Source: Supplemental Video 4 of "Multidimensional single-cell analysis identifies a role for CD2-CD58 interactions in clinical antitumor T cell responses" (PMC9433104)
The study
The authors confine human CD19-specific CAR T cells with tumor cells in arrays of nanowells, follow individual wells by time-lapse imaging (TIMING), and ask which properties of T cells and tumor cells relate to T cell function.

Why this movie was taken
It belongs to a comparison of CAR T cells placed with the parental human diffuse large B cell lymphoma line HBL-1, which lacks CD58 (homozygous deletion), or with HBL-1 made to express CD58. This movie shows the parental line. One nanowell is shown, with a healthy donor-derived 19-28z CAR T cell as effector (blue) and HBL-1 cells as targets (red), over a grey image of the well. Green denotes Annexin V staining, used to detect target apoptosis; green over red can look orange or yellow. Methods give a 20x objective and one image every 5 min for 6 h; the printed clock (hh:mm) runs from 00:00 to 06:00. Playback is sped up 900x. Scale bar 20 µm. Text labels are beside the well.

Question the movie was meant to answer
How does a single CAR T cell behave in a well with lymphoma cells lacking CD58, and does the state of the target cells change over six hours, and if so when?

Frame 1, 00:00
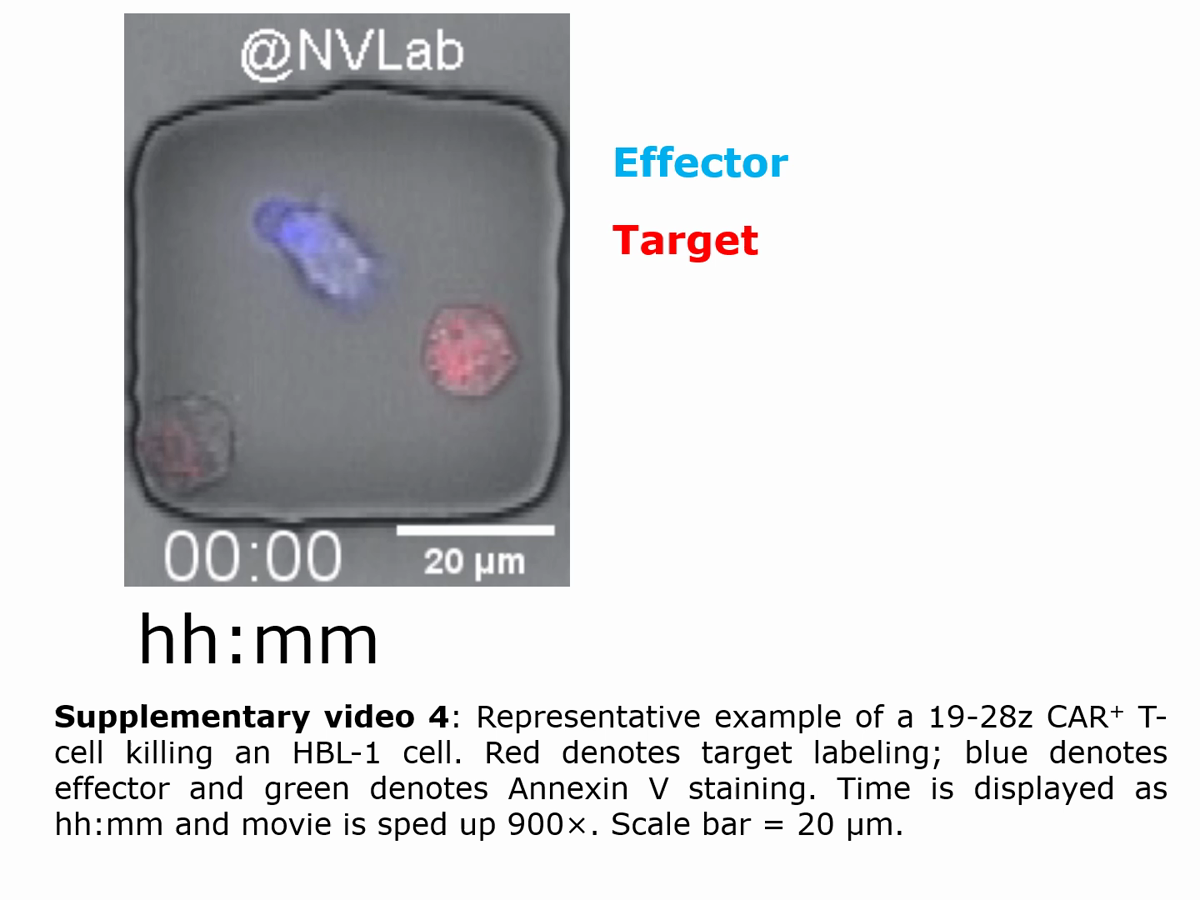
A single 19-28z CAR T cell is confined with two HBL-1 lymphoma cells and, at this moment, touches neither. Its CAR joins a CD19-binding domain to CD28 and CD3ζ signalling domains, so contact with CD19 on a B cell can trigger it without a native T cell receptor. Normally the T cell crawls, adheres, builds a synapse and releases perforin and granzymes, which drive the target into apoptosis. The dying cell then exposes phosphatidylserine, which Annexin V binds. HBL-1 lacks CD58, the ligand for CD2 on T cells, so one adhesive and costimulatory input is missing. The movie tests whether CAR engagement can still produce stable contact and death, and how fast.

The T cell is already polarised: it is stretched to about 20 µm, with a narrow knob at one end, probably the uropod, and a broader end toward the nearer target several micrometres away. That shape suggests a motile cell, though one frame cannot show movement or direction. The nearer target is compact and well labelled; the one in the corner carries much less dye, perhaps from uneven loading or poorer health. Neither shows clear Annexin V signal, so there is no sign of apoptosis at the start.

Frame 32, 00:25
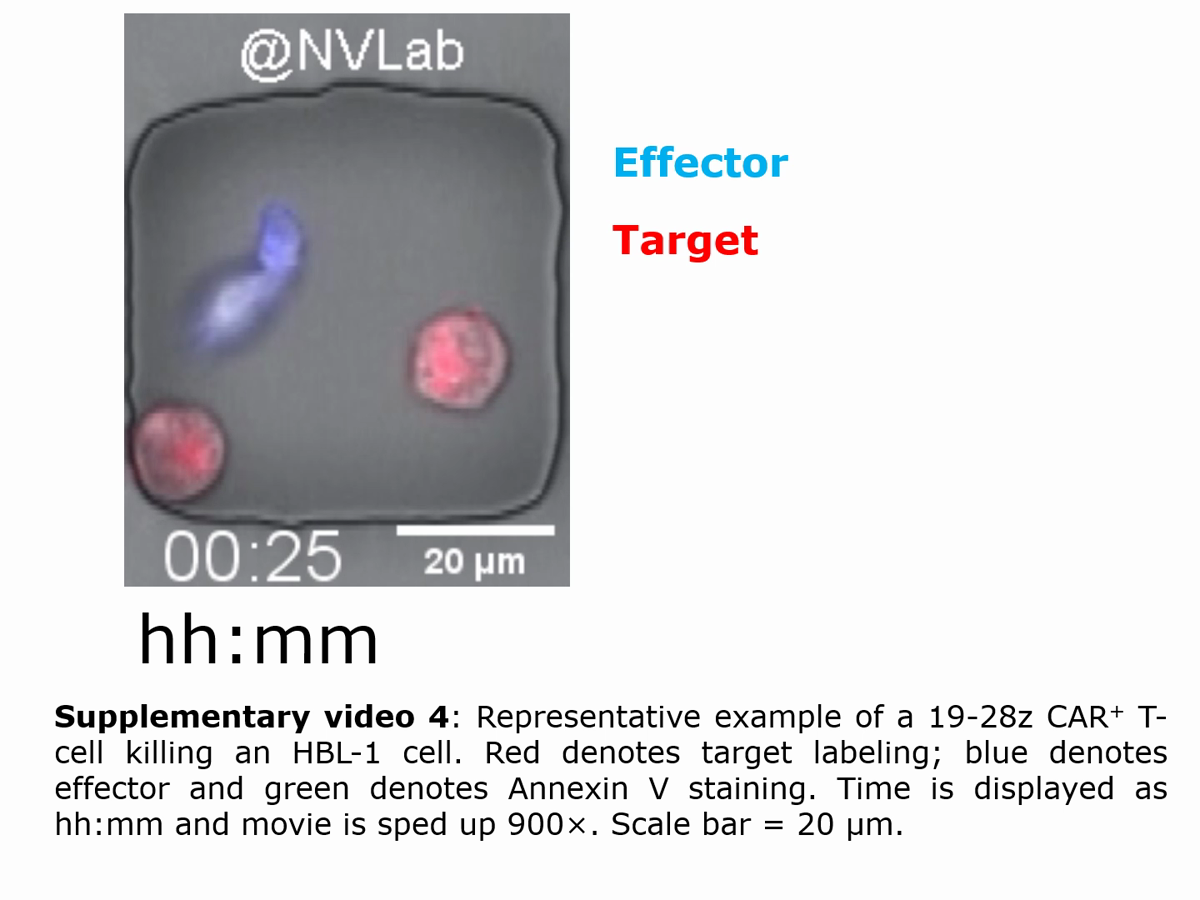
The CAR T cell is searching: it crawls and turns repeatedly but has not yet touched either lymphoma cell, so nothing here tests CD58 loss. It briefly rounds up at 00:10, moves away from both targets by 00:15, then doubles back and by 00:25 points toward the corner target, with a gap of several micrometres. Steps of roughly 6-15 µm per 5 min mean at least 1-3 µm/min. The narrow knob trails after each of these turns, which supports its being the uropod, where actomyosin contraction probably pulls up the rear while actin polymerisation pushes the front. The reversals look more like random search than chemotaxis.

Both HBL-1 cells change outline, and the nearer one puts out a short protrusion at 00:15, so they appear alive; neither shows clear Annexin V signal. The corner cell's label now nearly matches its neighbour's, so my suggestion of poor loading or health looks wrong; a shift in focus or cell height is more likely.

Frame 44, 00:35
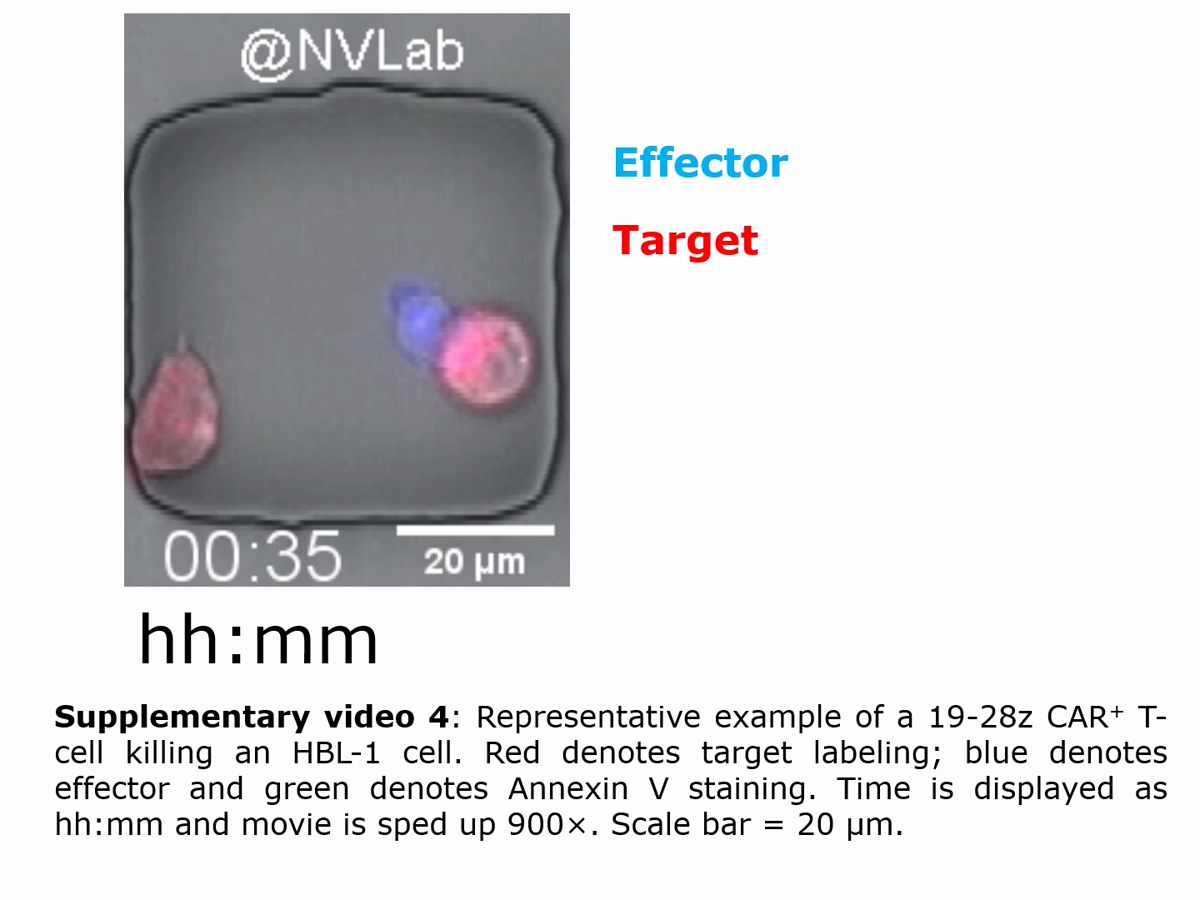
The CAR T cell has made its first visible contact with a lymphoma cell, so the test of CD58 loss begins between 00:30 and 00:35. By 00:30 it had turned away from the corner target and stretched to about 24 µm toward the other one. Five minutes later it had covered roughly 15 µm (about 3 µm/min) and lay against that cell, shortened to about half its length, with the narrow uropod trailing away from the contact.

Landing front-first fits actin-driven crawling into the target. The shortening may be an early stop response, in which CAR-CD19 binding and probably LFA-1-ICAM-1 adhesion halt migration, but the cell may also partly overlap the target. One frame cannot separate a forming synapse from a passing touch; if the uropod retracts and the T cell stays, a synapse becomes more likely.

The contacted target remains round without clear Annexin V signal. The untouched corner cell becomes pear-shaped with a thin spike, so it changes shape without T cell contact.

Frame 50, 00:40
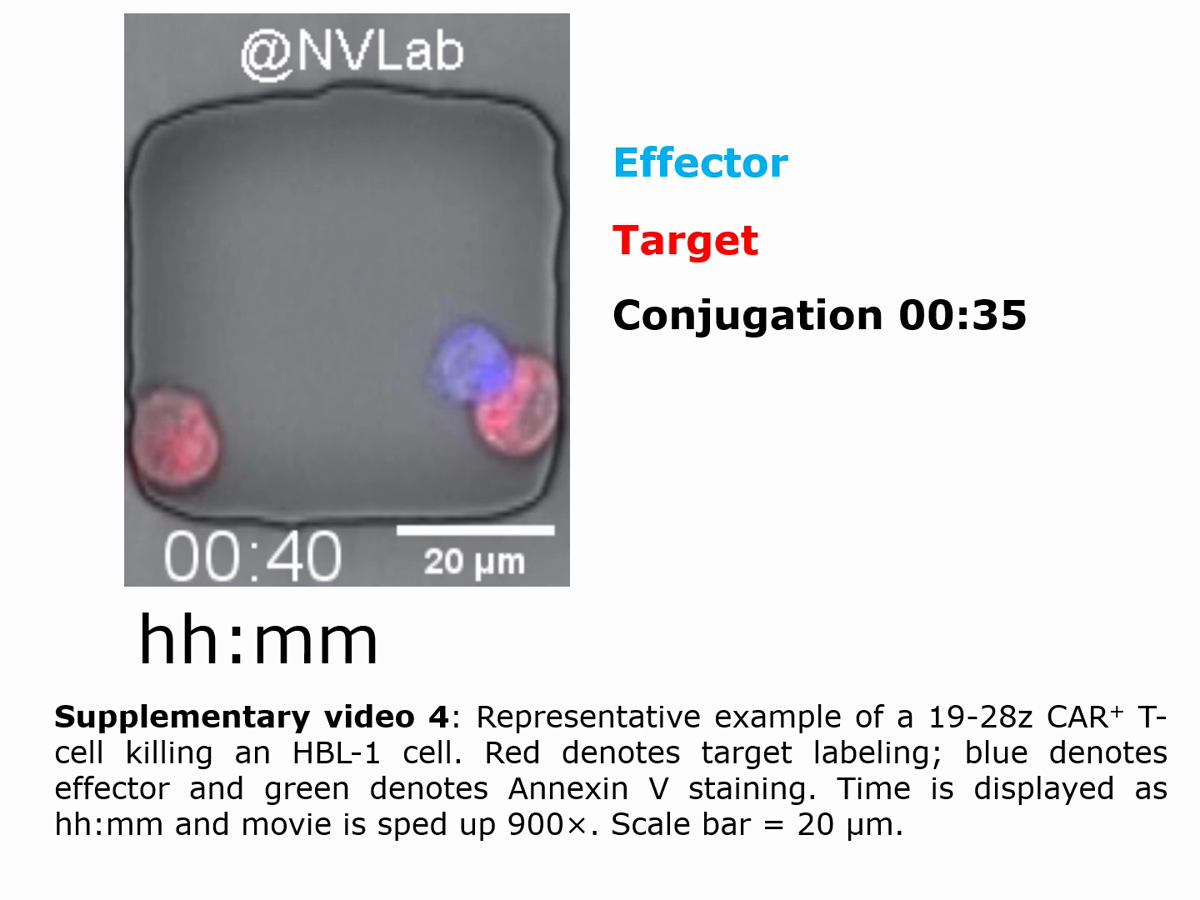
The CAR T cell is converting from crawling to attachment, so the contact made at 00:35 now looks more like a forming synapse than a passing touch. Its uropod has retracted and it has rounded to about 10 µm across, pressed broadly against the same HBL-1 cell. This fits CAR signalling suppressing migratory polarity and redirecting actin toward the interface. The authors' label also dates conjugation to 00:35.

Both partners shift about 7-9 µm in the same direction, bringing the target up to the well wall. The T cell is probably pushing or carrying a loosely attached lymphoma cell, though drift could contribute. Staying joined through this move suggests that adhesion can start without CD58, probably through CAR-CD19 and LFA-1-ICAM-1, but five minutes does not establish stability.

The target shows no clear Annexin V signal, so any lytic hit has not yet produced detectable phosphatidylserine exposure. The untouched corner cell has withdrawn its spike and rounded up, so its earlier shape change was reversible.

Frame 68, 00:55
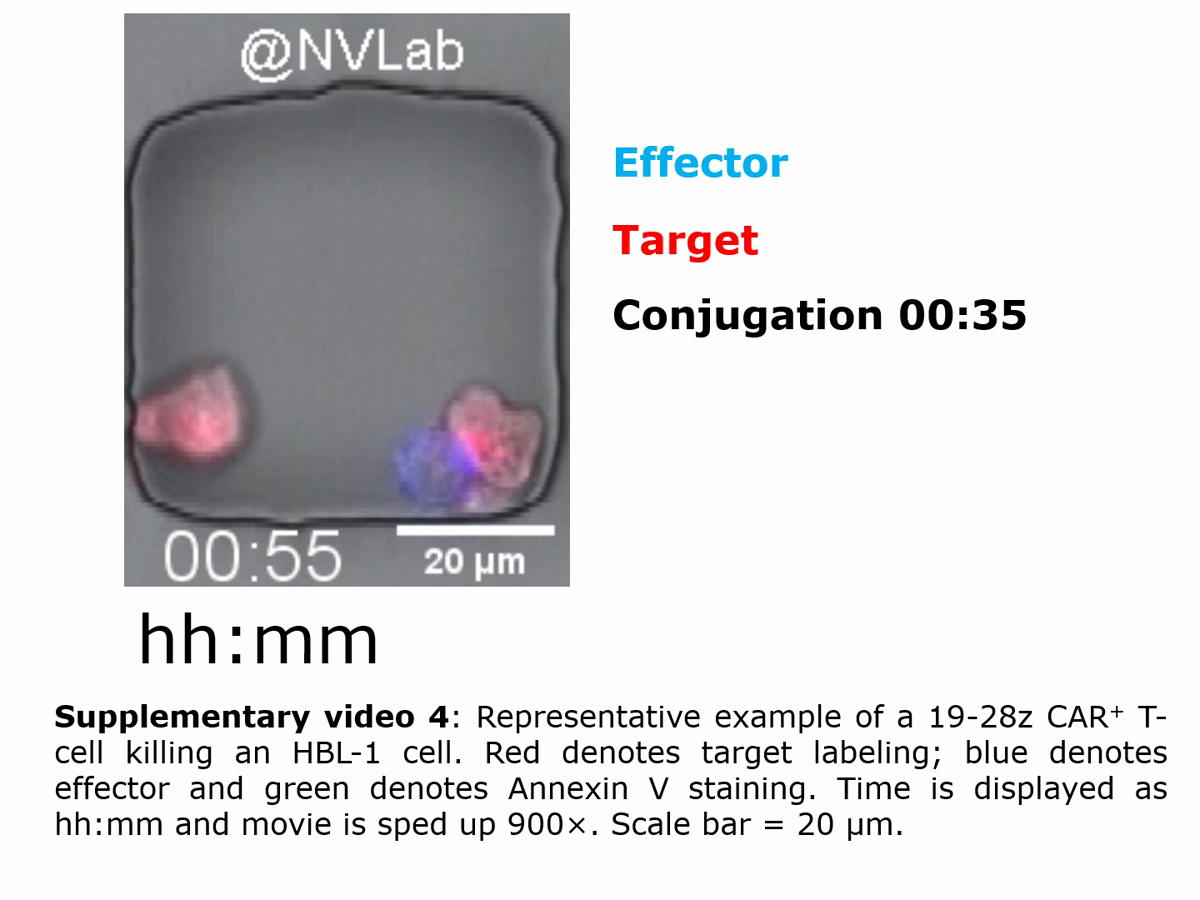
The CAR T cell is holding its conjugate, and its partner is starting to deform. The pair has now been attached for about 20 min, and the T cell stays rounded without a uropod while it swings from one side of the target to a neighbouring side, so adhesion survives considerable movement without CD58. The T cell's label is strongest at the interface. That could mean membrane or organelles gathering at a synapse, but overlap of the two cells could look the same, and this dye cannot report lytic granules.

The target is still round at 00:45, stretches by 00:50 with a lobe away from the T cell, and is lobed and irregular by 00:55. This could be early blebbing after perforin and granzyme entry, when caspases drive actomyosin contraction, or mechanical pulling, or the cell's own motility. The untouched corner cell also becomes tailed by 00:55, so shape alone is weak evidence of injury. Neither lymphoma cell shows clear Annexin V signal, so apoptosis is not yet established.

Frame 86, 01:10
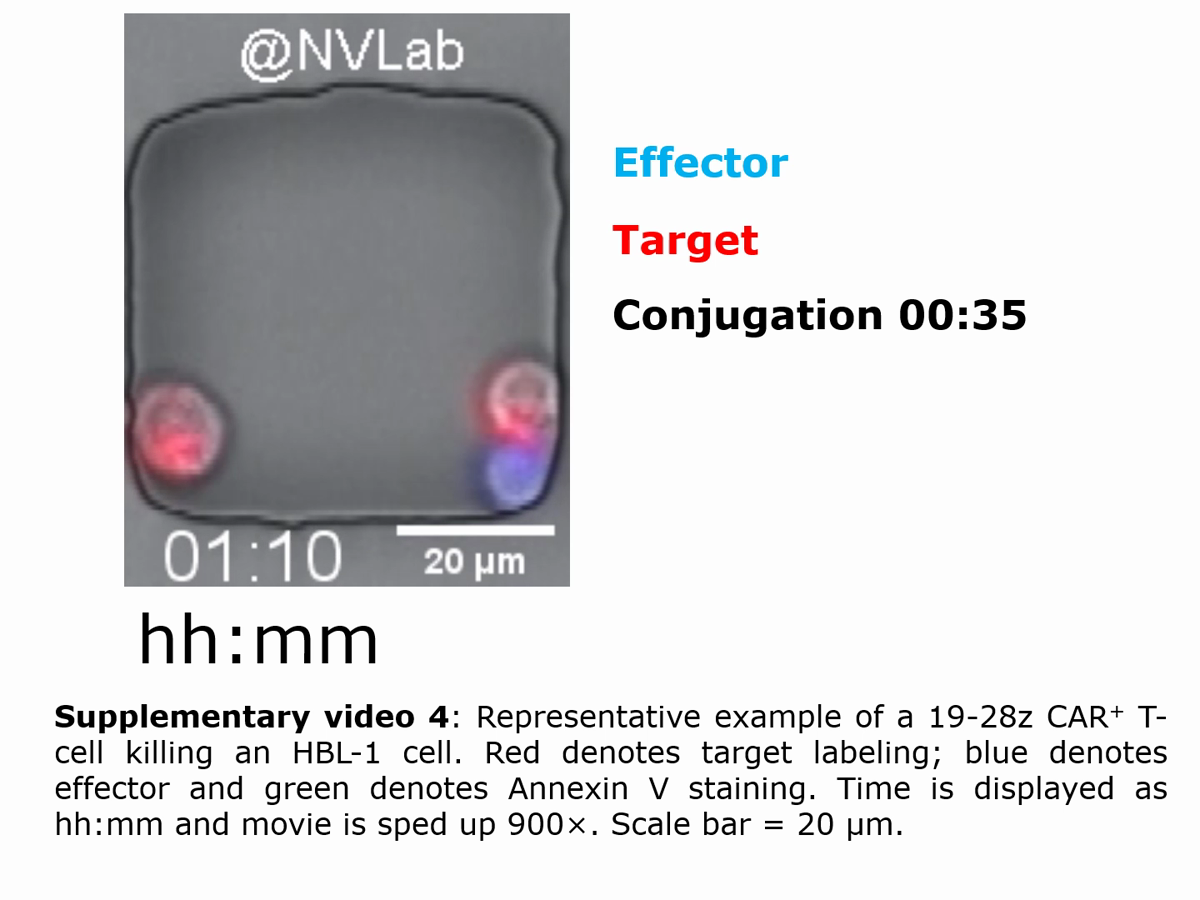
The CAR T cell keeps its grip on the same HBL-1 cell, now about 35 min after first contact, so CD58 loss has not prevented a sustained conjugate. It slides around the target between 00:55 and 01:05 without detaching or regrowing a uropod, and by 01:10 the joined pair has moved about 5 µm to the side wall. Continued CAR-CD19 engagement and integrin adhesion probably maintain this mobile interface.

The target loses its lobes and is smooth and round at 01:00 and 01:05. That reversal weakens my suggestion of early blebbing at 00:55 and favours ordinary motility or pulling. At 01:10 its outline is narrower, about 9 µm instead of 12, which could be early apoptotic shrinkage or just squeezing and tilting against the wall. Its dye gathers toward the T cell, but the untouched cell's dye also becomes lopsided, so this is not evidence of a lytic hit. Neither lymphoma cell shows clear Annexin V signal; any delivered granzyme has yet to produce detectable phosphatidylserine exposure.

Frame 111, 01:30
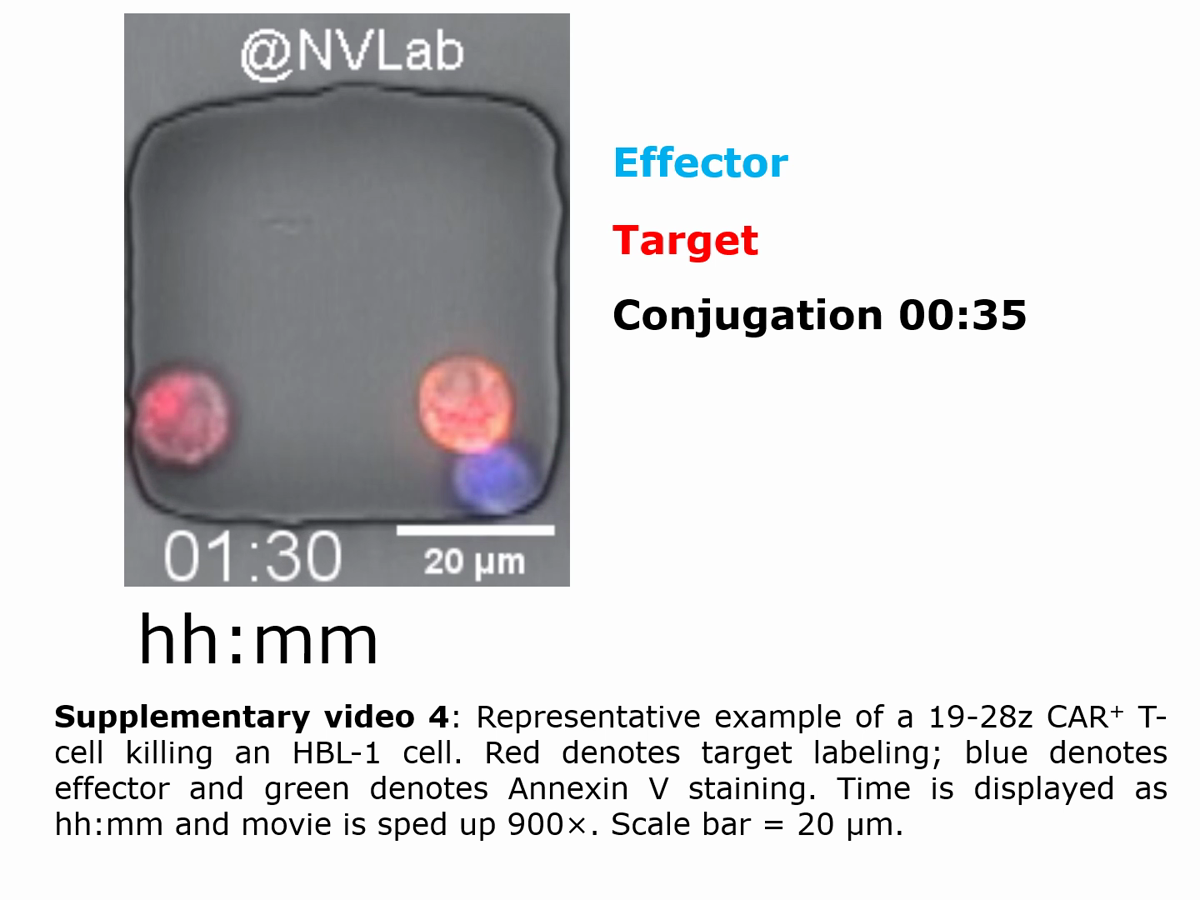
The contacted HBL-1 cell has begun to expose phosphatidylserine: at 01:30 its surface carries a clear Annexin V rim, about 55 min after contact, with a fainter hint at 01:25. The most likely cause is a perforin-granzyme hit. Purified perforin alone flips the lipid within 5-15 min, without needing calcium entry and in cells that still exclude propidium iodide (PMC3171411). Granzyme-activated caspases can also expose it, by switching off flippases and activating the scramblase Xkr8, and Fas ligand could contribute. The rim therefore reports an attacked membrane, but not yet certain death. The blurred glow at 01:20 is defocus, so it cannot date the onset.

The CAR T cell stays rounded against its partner throughout, even as the pair leaves the side wall, returns and leaves again. The untouched HBL-1 cell remains Annexin V-negative, pointing to a contact-dependent hit rather than general ill health. One CAR T cell can thus mark its target without CD58, though one well cannot show whether CD58 would speed it.

The target is round and about 12 µm wide again, so its narrowing at 01:10 was probably squeezing or tilting, not apoptotic shrinkage.

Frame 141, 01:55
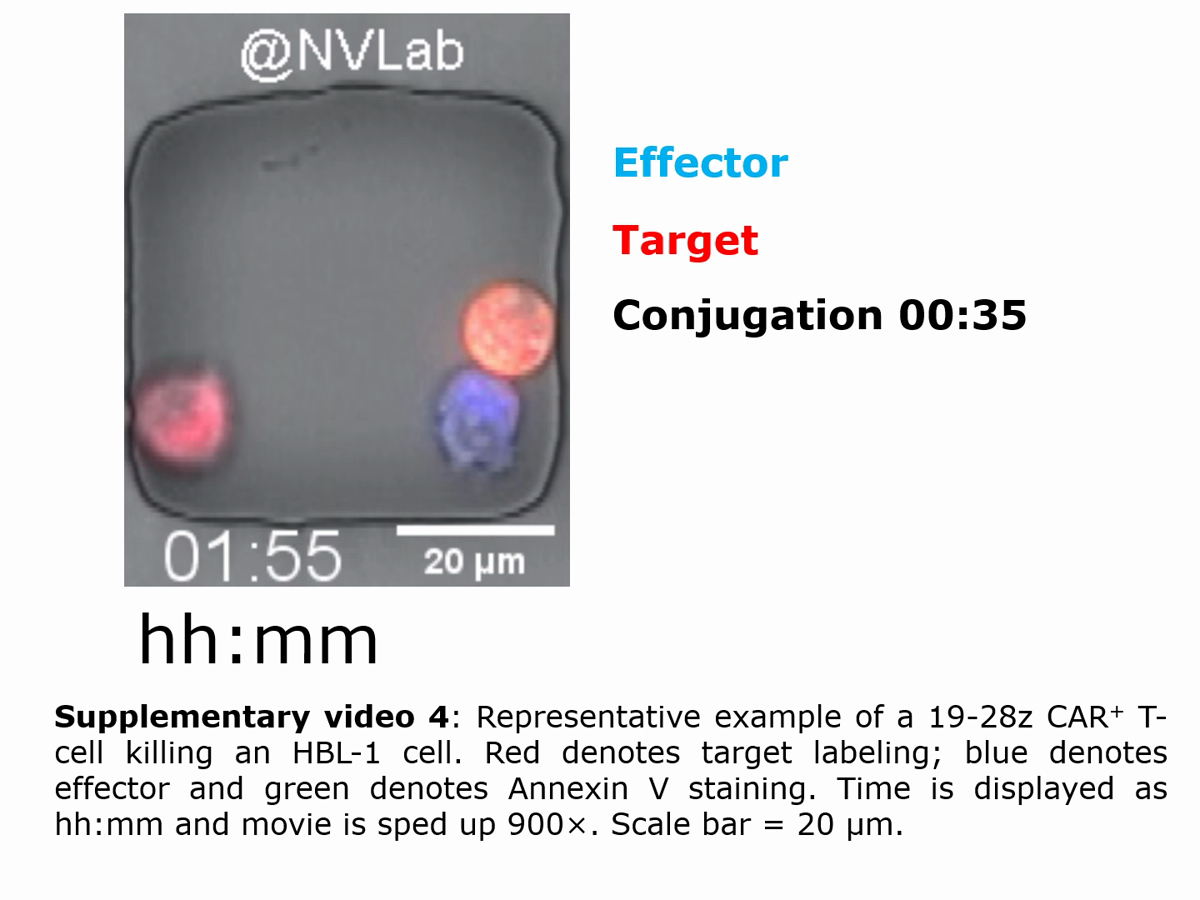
The CAR T cell is still attached to its Annexin V-marked target, 80 min after conjugation and about 25 min after clear staining, so a marked target has not yet prompted release. The pair blurs from 01:35 to 01:45 while the untouched cell stays sharp, suggesting that the conjugate moved vertically, perhaps as the T cell climbed the wall. Annexin V changes cannot be judged until it refocuses at 01:50.

By 01:55 the T cell has enlarged from about 10 µm across to 11 by 13 µm, with an irregular, ruffled edge away from the target. This fits renewed actin activity and spreading, possibly a prelude to detachment, but no gap has opened.

The target keeps its Annexin V signal yet remains round and about 12 µm wide, without clear blebbing or fragmentation; phosphatidylserine exposure is preceding any visible collapse. The untouched HBL-1 cell keeps changing shape and shows no clear Annexin V signal, which still supports a contact-dependent hit.

